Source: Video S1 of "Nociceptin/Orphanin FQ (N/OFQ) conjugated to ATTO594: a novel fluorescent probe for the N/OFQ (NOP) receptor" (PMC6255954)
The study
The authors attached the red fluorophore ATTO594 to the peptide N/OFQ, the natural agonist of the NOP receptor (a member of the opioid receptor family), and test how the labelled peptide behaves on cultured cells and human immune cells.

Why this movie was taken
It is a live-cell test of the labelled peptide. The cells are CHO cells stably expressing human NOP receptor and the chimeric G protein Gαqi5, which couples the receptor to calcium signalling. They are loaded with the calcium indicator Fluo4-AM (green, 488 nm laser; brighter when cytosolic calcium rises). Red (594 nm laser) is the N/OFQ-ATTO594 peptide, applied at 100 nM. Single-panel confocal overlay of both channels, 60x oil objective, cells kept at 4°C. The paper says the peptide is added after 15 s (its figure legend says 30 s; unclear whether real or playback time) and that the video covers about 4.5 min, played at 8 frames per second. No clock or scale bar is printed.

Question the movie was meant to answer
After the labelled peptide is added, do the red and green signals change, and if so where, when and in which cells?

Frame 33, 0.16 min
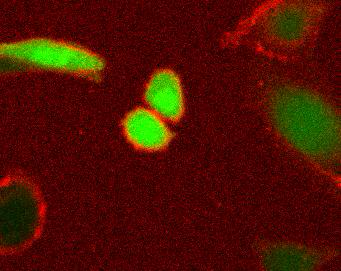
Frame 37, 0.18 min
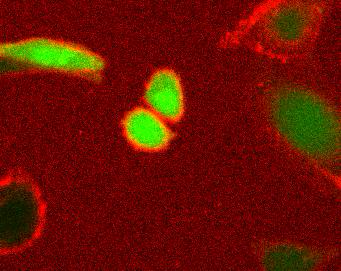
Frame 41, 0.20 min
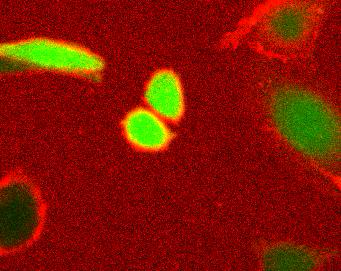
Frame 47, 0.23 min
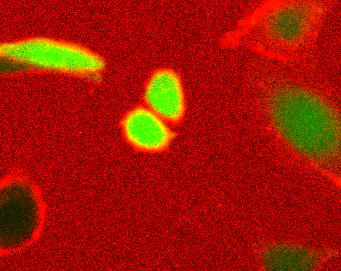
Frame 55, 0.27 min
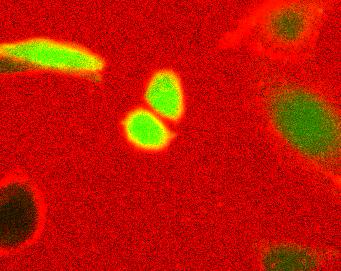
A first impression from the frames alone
A single cell fires an all-or-none calcium transient while its peptide-coated neighbours stay silent. Seen: this cell's Fluo4 doubles by frame 33, its nucleus fills in, and it returns to rest by about frame 64 while bath peptide is still high. The unsaturated large broad, lower broad and upper spread cells show no such rise and fall, although all are bathed and the upper spread cell is heavily labelled. Known: Gαqi5 should couple NOP to IP3-driven calcium release. Inference: in a stable line on cold coverslips, response may be limited by something other than peptide binding, such as Gαqi5 level, store filling, or high Fluo4 loading buffering calcium. The responder has the lowest resting Fluo4 signal, which fits the buffering idea. Addition-evoked ATP release is an alternative.

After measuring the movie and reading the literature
One cell flashes calcium as peptide washes in
As labelled peptide washed in, 1 of 7 measured cells (a dim one at the edge) gave a minute-long whole-cell rise in calcium dye signal and later 3-4 much weaker ones, while the other 6 showed no such abrupt rise; the cause was not tested.

What is missing comes first: the movie has no vehicle, NOP antagonist or purinergic block, no companion movie, and one responding cell. Why it fired is inference.

What is seen: as peptide washes in, 1 of 7 measured cells, the dim one at the lower left edge, nearly doubles its Fluo4 signal between frames 31 and 33 (ratio 1.90), nucleus and cytoplasm together; the other 6 read 0.99-1.01. It is back at baseline by about frame 63. The change is confined to the cell and visible in luminance, and fitted bleed-through is not positive.

The first reader's account needs narrowing. The whole green channel steps up 1.28-fold at frame 41 and 1.25-fold at 193-195, so much of the second peak is not calcium. The same steps are visible in Fig. 4D, although constant gain is stated; matching them gives about 2 s per frame. 'All-or-none' fails: the same cell shows weaker events at 105, 167 and 509, and probably 213 (ratios 1.11-1.22), seen in none of the other 6 cells. 'Silent' holds only for an abrupt flash: the lower pair cell drifts up 7% and a tiny left tip, noisy and red-labelled, up to 57% in the same window, and several regions brighten slowly later, 2.4-fold in the lower broad cell and 4.7-fold in the dim left strip.

The best account is a wash-in evoked calcium transient (0.70), most simply NOP/Gαqi5 (0.45). ATP or shear (0.25) and spontaneous spiking (0.22) stay open: only 12 sampled frames precede the peptide, and the cell later fires without fresh peptide. The buffering idea is weak: the dim strip, nearly as dim, did not flash, though it may be a cell edge. Rim label was similar in four non-flashing cells but lower in two.

The paper shows only the central pair and describes a slow rise at 4°C; nothing on this cell was found in the text read or the supplement. The nearest known paper uses the same line and already notes partial responses (PMC9140256); mixed prompt, slow and absent responses are known elsewhere. What remains new is one small instance. The practical lesson is to remove the frame-wide steps before reading green as calcium.

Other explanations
1) ATP or shear at perfusion, 0.25. For: onset follows wash-in; this cell line has ATP-responsive purinoceptors (PMC9140256). Against: nothing measured. Two searches for flow-evoked ATP in CHO gave no direct match.
2) Spontaneous spiking, 0.22. For: later events at 105, 167, 213, 509; 12-sample baseline. Against: the first is about four times larger and closely follows arrival.
3) Artefact, 0.08. Bleed-through: fitted green per red in this cell is -0.012, i.e. no positive bleed. Gain steps fall at 41 and 193, not 33. Focus or codec would not spare 6 cells.
As reasons for selectivity (separate question): 4) Fluo4 buffering, about 0.1: the responder is dimmest (16.0), but the dim strip is nearly as dim (18.1) and reads 1.03 at frame 33; n = 1 responder, strip may be a cell edge, and brightness is not dye load. 5) Peptide binding, about 0.05: rim red 97th percentile 168 in the responder, 178 pair, 158 left-top, 156 upper spread; but 83 large and 56 lower broad are weaker, so low label could contribute in those two.

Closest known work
Nearest: PMC9140256 (opened in passages), same group, same CHO hNOP-Gαqi5 line and Fluo-4. Same: N/OFQ raises calcium, proportion of responding cells is scored, only some biosensor cells respond to triggered neutrophils; ATP also raises calcium. Differs: there patchiness is explained by the neutrophil source. Left as new: only that, with peptide bathing the whole field at nominal 4°C, 1 of 7 cells fires promptly and then weakly again.
PMC4387530 (opened in passages): uniform ATP on urothelial cells gives 21% slow or absent, 33% peak-plateau and 47% peak-spiking. Same kind of mixture; other cell and receptor.
PMC5646906 (opened in passages): HEK293T with carbachol; some cells answer only the onset, others spike. Same kind; other receptor.
PMC6255954 (source, opened).

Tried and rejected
Bleed-through as cause of the flash: fitted slope -0.012. Gain step: at 41 and 193, not 33. Codec chroma error: luminance and all sub-regions agree. Saturation hiding neighbours: restricted pixels still flat at frame 33. Pooling the pair: split into two cells, neither flashes. Shared flicker at 105, 167, 509: other 6 cells 0.98-1.02 at those frames. Intracellular wave: not resolved, only every second frame available. My earlier 5-sd list flagged the large broad cell often; those deviations are mostly about 1% after its early fall and come from an underestimated noise level once it saturates.

